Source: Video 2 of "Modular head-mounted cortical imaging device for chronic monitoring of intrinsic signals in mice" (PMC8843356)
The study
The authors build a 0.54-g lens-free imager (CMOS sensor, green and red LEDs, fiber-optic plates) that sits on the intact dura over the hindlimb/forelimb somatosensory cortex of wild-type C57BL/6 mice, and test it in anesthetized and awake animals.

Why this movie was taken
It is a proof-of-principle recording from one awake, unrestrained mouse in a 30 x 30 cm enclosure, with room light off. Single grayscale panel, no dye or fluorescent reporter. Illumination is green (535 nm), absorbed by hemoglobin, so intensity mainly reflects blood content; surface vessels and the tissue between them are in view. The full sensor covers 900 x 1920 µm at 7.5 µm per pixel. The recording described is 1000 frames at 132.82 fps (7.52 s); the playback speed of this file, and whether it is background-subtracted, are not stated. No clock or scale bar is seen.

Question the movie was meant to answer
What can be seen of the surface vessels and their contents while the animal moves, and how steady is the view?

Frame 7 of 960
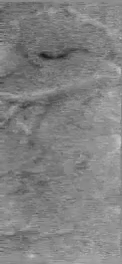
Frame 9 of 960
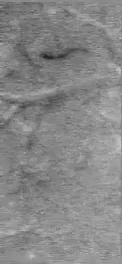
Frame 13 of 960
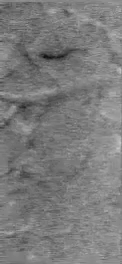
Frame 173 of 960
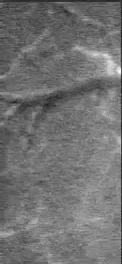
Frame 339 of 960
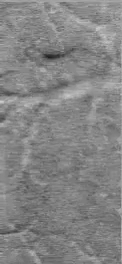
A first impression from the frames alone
Field-wide dark and pale phases may come from per-frame contrast scaling, not blood volume. Seen: the tissue looks darkest and its grain weakest when the pale column is brightest (frames 192-247). The grain becomes very strong once the column is gone and little differs from the reference (frame 274). The tissue looks paler again once the segment is the darkest feature (frame 302). Rescaling each frame to its extreme values would do this. It could also explain why tissue, vessels and margin flicker together, and why contrast grew stepwise at the start. If so, fading and recovery of vessels need rechecking, although packet motion and direction would survive. The darkness lasting from about frame 808 to the end is not simply explained this way.

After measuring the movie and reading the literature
Brain video's dark and pale phases mislead
In this one video of a moving mouse's brain surface, the swing from dark to pale tissue around frames 190-300 follows the subtraction of a single frame and a contrast gain that changes from frame to frame, so it cannot be read directly as a change in blood content.

Under green light, cortex holding more blood looks darker. This movie seems to show cortex darkening to about frame 235 and paling by about 291. The first reader suspected contrast scaling. That is largely right for this stretch of this one recording, but raw counts are unavailable, so the cause is inferred.

The key is a frame absent from the stills. Frame 271 is blank, the only one of 480. A difference movie goes blank when the reference is subtracted from itself; the paper says it used 'a background frame' without naming it. Everything drawn is then change relative to one instant. Vessels should fade towards it and can return with opposite tone. The fixed dark segment, present in 339 of 339 frames after 283, is probably the imprint of pale vessel content in that instant (inference).

Display gain also changed. In 8 of 8 frames beside 271 grain is stronger than in all 449 distant frames, although structure has shrunk and the grey range stays wide. I tested whether compression could do this. With fixed gain, 0 of 5 encoder settings raised the noise or kept the range; with min-max scaling, 5 of 5 did, but too strongly (noise ratio 2.9-3.0 against 1.6 observed). So variable gain is well supported; the exact rule is not.

The sign can be checked roughly. Against the top and right edges, which flicker least, tissue was brighter in 26 of 28 frames at 192-247, where it is drawn darkest, and in 0 of 12 at 296-320, where it is drawn pale. The bottom edge disagrees; it flickers like tissue and is a poor zero. The paper's kymographs give separate support: bright near 130-180, no recovery around 250-300, a darker second half; three of six edge-based peaks match clear bands. Dimming from 157 to 235 is real in both, and after 280 the display follows the edge-based trace better (r 0.67-0.75). The darkness after about 820 agrees with the kymographs and is probably a real intensity change.

Two side claims are not supported. The flicker is periodic, near 23 Hz or its alias, and largely spares two edges. The opening contrast growth raises range and grain together, unlike rescaling.

Nearest opened work, PMC8239232, used a 1000-frame average as reference. Flow speeds from stripe angles should survive (inference). This is a caution about one file, not new biology.

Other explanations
1. True blood-volume phases exactly as displayed (about 6%). For: Fig. 6c with a fixed lookup table shows real whole-field changes, and tissue truly dims from about 157 to 235 (edge-based 9.4 to 4.1), in the same direction as the display. After frame 280 display and edge-based trace correlate 0.67-0.75. Against: they move oppositely over 1-157 and 235-291, and Fig. 6d does not show the recovery.
2. Fixed gain with LED or sensor drift (about 4%). Against: 0 of 5 encoder settings gave more noise near the blank frame or kept the range.
3. Codec keeping more grain in simple images, as full cause (about 4%, lowered after the control). Against: same 5 of 5 simulations. Limit: the movie's true encoder and original size are unknown.
4. Flicker caused by rescaling (about 12%). Against: it is periodic (0.174-0.176 cycles/frame = 23 Hz or alias 43 Hz, 44% of tissue high-pass power, plus a 10 Hz or alias 56 Hz line), and the right-edge slope is 0.25-0.29 whether the edge is drawn at level 82 or 213. Regular vertical stripes of similar spacing, by eye, are in Fig. 6d. Illumination/readout ripple plus possible heartbeat is likelier; which one is untested.
5. Start-up contrast growth caused by rescaling (about 20%). Against: range and grain rise together; encoder start-up is likelier but untested.

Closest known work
Nearest opened: PMC8239232 (passages around search words). Same: CMOS brain-surface sensor, reference subtraction, division by a reference, heartbeat seen as periodic brightness change and vertical line-scan stripes. Differs: its reference is a 1000-frame average, so no single instant goes blank or is imprinted; no frame-dependent display gain in the passages read.
PMC8843356 (opened): the same recording; reports background-frame differencing and kymographs, not which frame nor the scaling.
PMC8205298 and PMC7914329 (abstract openings only): extreme values or min-max rescaling distort comparisons in other kinds of image.
Left as new: only the identification of frame 271 as reference and of the variable gain in this one file. The principle is ordinary.

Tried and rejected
- Affine regression between frames: ambiguous (gain versus grain r 0.41), dominated by the periodic flicker.
- Median versus its position between extremes (r 0.98, frames 20-350): partly circular, not used as proof.
- Decoded minimum follows median flicker (slope 0.67-1.17), which strict min-max scaling would not give before compression; counts against the exact form.
- Full range is 17% lower near 271 (172 versus 207); also against the exact form.
- Bottom and left edges as a zero: fail or only partly agree; flicker shows they behave like tissue.
- Displayed and edge-based tissue correlate -0.16/-0.22 before frame 260 but 0.75/0.67 after 280: the artefact is not uniform.
- Automatic path along the vessel jumped at both ends; only x about 45-75 is trusted.
- Duplicates or splices: none found.

